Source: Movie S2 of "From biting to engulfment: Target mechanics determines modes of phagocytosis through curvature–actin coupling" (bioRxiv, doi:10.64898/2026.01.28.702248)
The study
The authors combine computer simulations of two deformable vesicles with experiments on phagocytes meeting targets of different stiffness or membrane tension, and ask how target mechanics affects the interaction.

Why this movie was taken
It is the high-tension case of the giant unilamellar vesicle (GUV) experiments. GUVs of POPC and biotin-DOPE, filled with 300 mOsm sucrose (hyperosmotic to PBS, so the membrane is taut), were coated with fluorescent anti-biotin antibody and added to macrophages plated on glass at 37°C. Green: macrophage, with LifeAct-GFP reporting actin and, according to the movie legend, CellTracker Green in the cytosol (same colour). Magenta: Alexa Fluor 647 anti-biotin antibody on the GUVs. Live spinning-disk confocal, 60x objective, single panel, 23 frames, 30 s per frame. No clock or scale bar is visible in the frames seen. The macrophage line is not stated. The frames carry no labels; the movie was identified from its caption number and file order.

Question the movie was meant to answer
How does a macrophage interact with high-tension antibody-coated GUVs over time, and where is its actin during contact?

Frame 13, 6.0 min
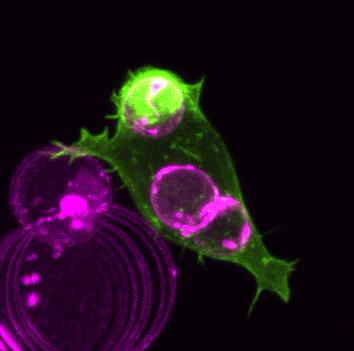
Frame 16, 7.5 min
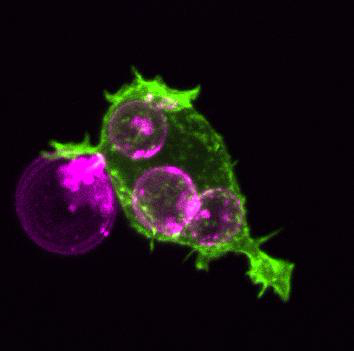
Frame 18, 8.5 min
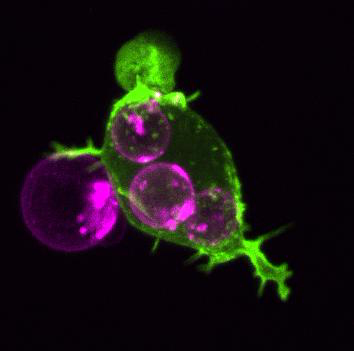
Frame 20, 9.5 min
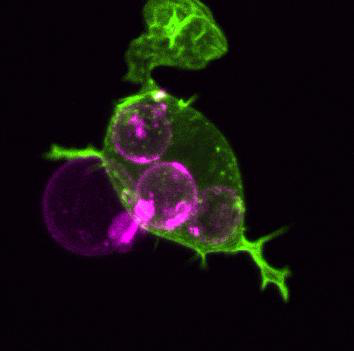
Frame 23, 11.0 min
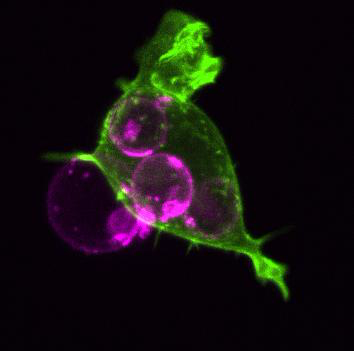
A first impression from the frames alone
A dense antibody body appears within the cell outline beside the cupless large GUV, which would be unexpected nibbling in the taut condition. Seen: at 9.0 min the aggregate meets the flank and overlaps LifeAct. At 9.5 min a dense body lies inside the outline, with bright material outside it, and small antibody-LifeAct spots lie just inside the edge at 9.5-11.0 min. No such body was visible on that side of the second GUV at 9.0 min. Inference: actin at the contact may draw in antibody-rich membrane without a cup. Sliding beneath the cell, or the second GUV's patch rotating into view, could look the same, and no severing is visible.

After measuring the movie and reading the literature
Apparent bite is probably vesicle overlapping the cell
In one contact, a bright antibody clump that seems to enter a macrophage is probably still attached to a large vesicle outside that shifted above or below the cell's edge, so the film does not show a taut vesicle being bitten.

The question is whether a macrophage nibbles a large antibody-coated vesicle in the taut condition. The deciding test, a depth view, cannot be run, so what follows is a judgement on one contact in one movie.

The overlap is real. From 9.0 min the vesicle's bright aggregate reaches the flank, and from 9.5 min 46-74% of it lies inside the cell outline. The body is not new: it keeps its area from frame 19 to 20 (578 and 571 px, Dice 0.84), stays joined to the bright tail in 5 of 5 frames, and follows the large vesicle (2.5 px scatter) better than the engulfed one (7.2 px). A severed piece or the second vesicle's patch is therefore unlikely.

It probably looks internal because the vesicle slid over or under the edge. Its far side moved 18 px towards the cell while the flank moved 2 px or less. Inside the cell, antibody haze continues across the fitted vesicle circle and drops beyond it in the three of four frames where this could be measured; frames 17-19 lack this step. That the movie is a projection is inferred; the Methods do not say.

Some measurements disagree. The body projects beyond the fitted rim far more than aggregates on free vesicles (31-75% of pixels against 3-16%). Frame 16, before the shift, was also bright at the rim position, and no rim was visible by eye. If circle centres are wrong by 3 px, moving with the vesicle beats standing still in only 68% of trials. Co-motion would also be expected of a fold pulled in but not cut. I therefore give overlap 75% and an uncut fold 18%.

A true bite behaves differently: in low-tension Movie S4 the one tracked cluster goes from 0.94 to 1.62 vesicle radii from its vesicle as they part. Edge LifeAct does not separate the cases, because it is barely raised even there. A small spot at the flank stays put in frames 20-23, but similar spots were present before contact.

Figure 7A uses this cell but stops at frame 14, and the text and supplement passages read do not mention the contact. Cornell et al. (PMC12716991) already showed bitten slack vesicles, engulfed tense ones and widely varying tension among electroformed vesicles. Even a real bite would most simply be one slack vesicle. Nothing new is established; the finding scores low.

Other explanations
1) Antibody-rich membrane or a satellite vesicle pulled towards or into the flank but not cut, about 18%. For: body projects beyond the rim; sustained contact; same co-motion expected; edge LifeAct slightly up in frame 23 (86 against 69). Against: LifeAct flat in frames 20-22 (63/76/70 against 68/70/66), but this is weak because the same measure at true bites in S4 gave only 51-57 against 51-52. The aggregate may also bulge or carry a satellite vesicle. 2) Completed bite of the dense body, about 2%. Against: joined to the tail in 5 of 5 frames; the true-bite control in S4 moves from 0.94 to 1.62 GUV radii while leaving its GUV. 3) Second GUV's patch rotating into view, about 3%. Against: 7.2 px scatter and equal-area continuity with the frame-19 aggregate. 4) GUV flattened against the cell, about 2% as sole cause: fitted radius unchanged at 47-49 px and the haze continues inside the outline. 5) Tiny bite at the small spot: separate question, see novel_case.

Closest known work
Nearest: PMC12716991 (opened; Cornell et al. 2025). Same: macrophages with anti-biotin POPC GUVs, and tension deciding bite or engulfment. It shows bites with lipid dye plus antibody, 15 trogocytosed GUVs at 0.26 +/- 0.33 mN/m and 12 phagocytosed at 11.7 +/- 11.2 mN/m, and wide tension variation among electroformed GUVs. Differs: tension measured per vesicle and bites verified. Nothing established here is new beyond it. PMC3022012 (opened): RAW cells capture the antibody-rich pole of Ramos cells and internalise sub-micron puncta; similar in an antibody-rich patch facing the phagocyte, but with cells and shown uptake. PMC11838726 (preprint of the first) and PMC12873970/PMC12869388 (versions of the source) were seen in search only.

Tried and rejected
Edge LifeAct on/off the body does not detect true bites in S4, so its near-null result counts little. A free circle fit gave noisy centres; repeated with constrained radius. Strip haze was confounded by the aggregate in frame 19, so it was repeated higher on the flank at matched LifeAct and then by distance from the GUV centre. Spot counts did not separate new from earlier spots. Looking by eye for the hidden rim found none. The aggregate-protrusion control went against a plain surface patch and lowered the main probability.

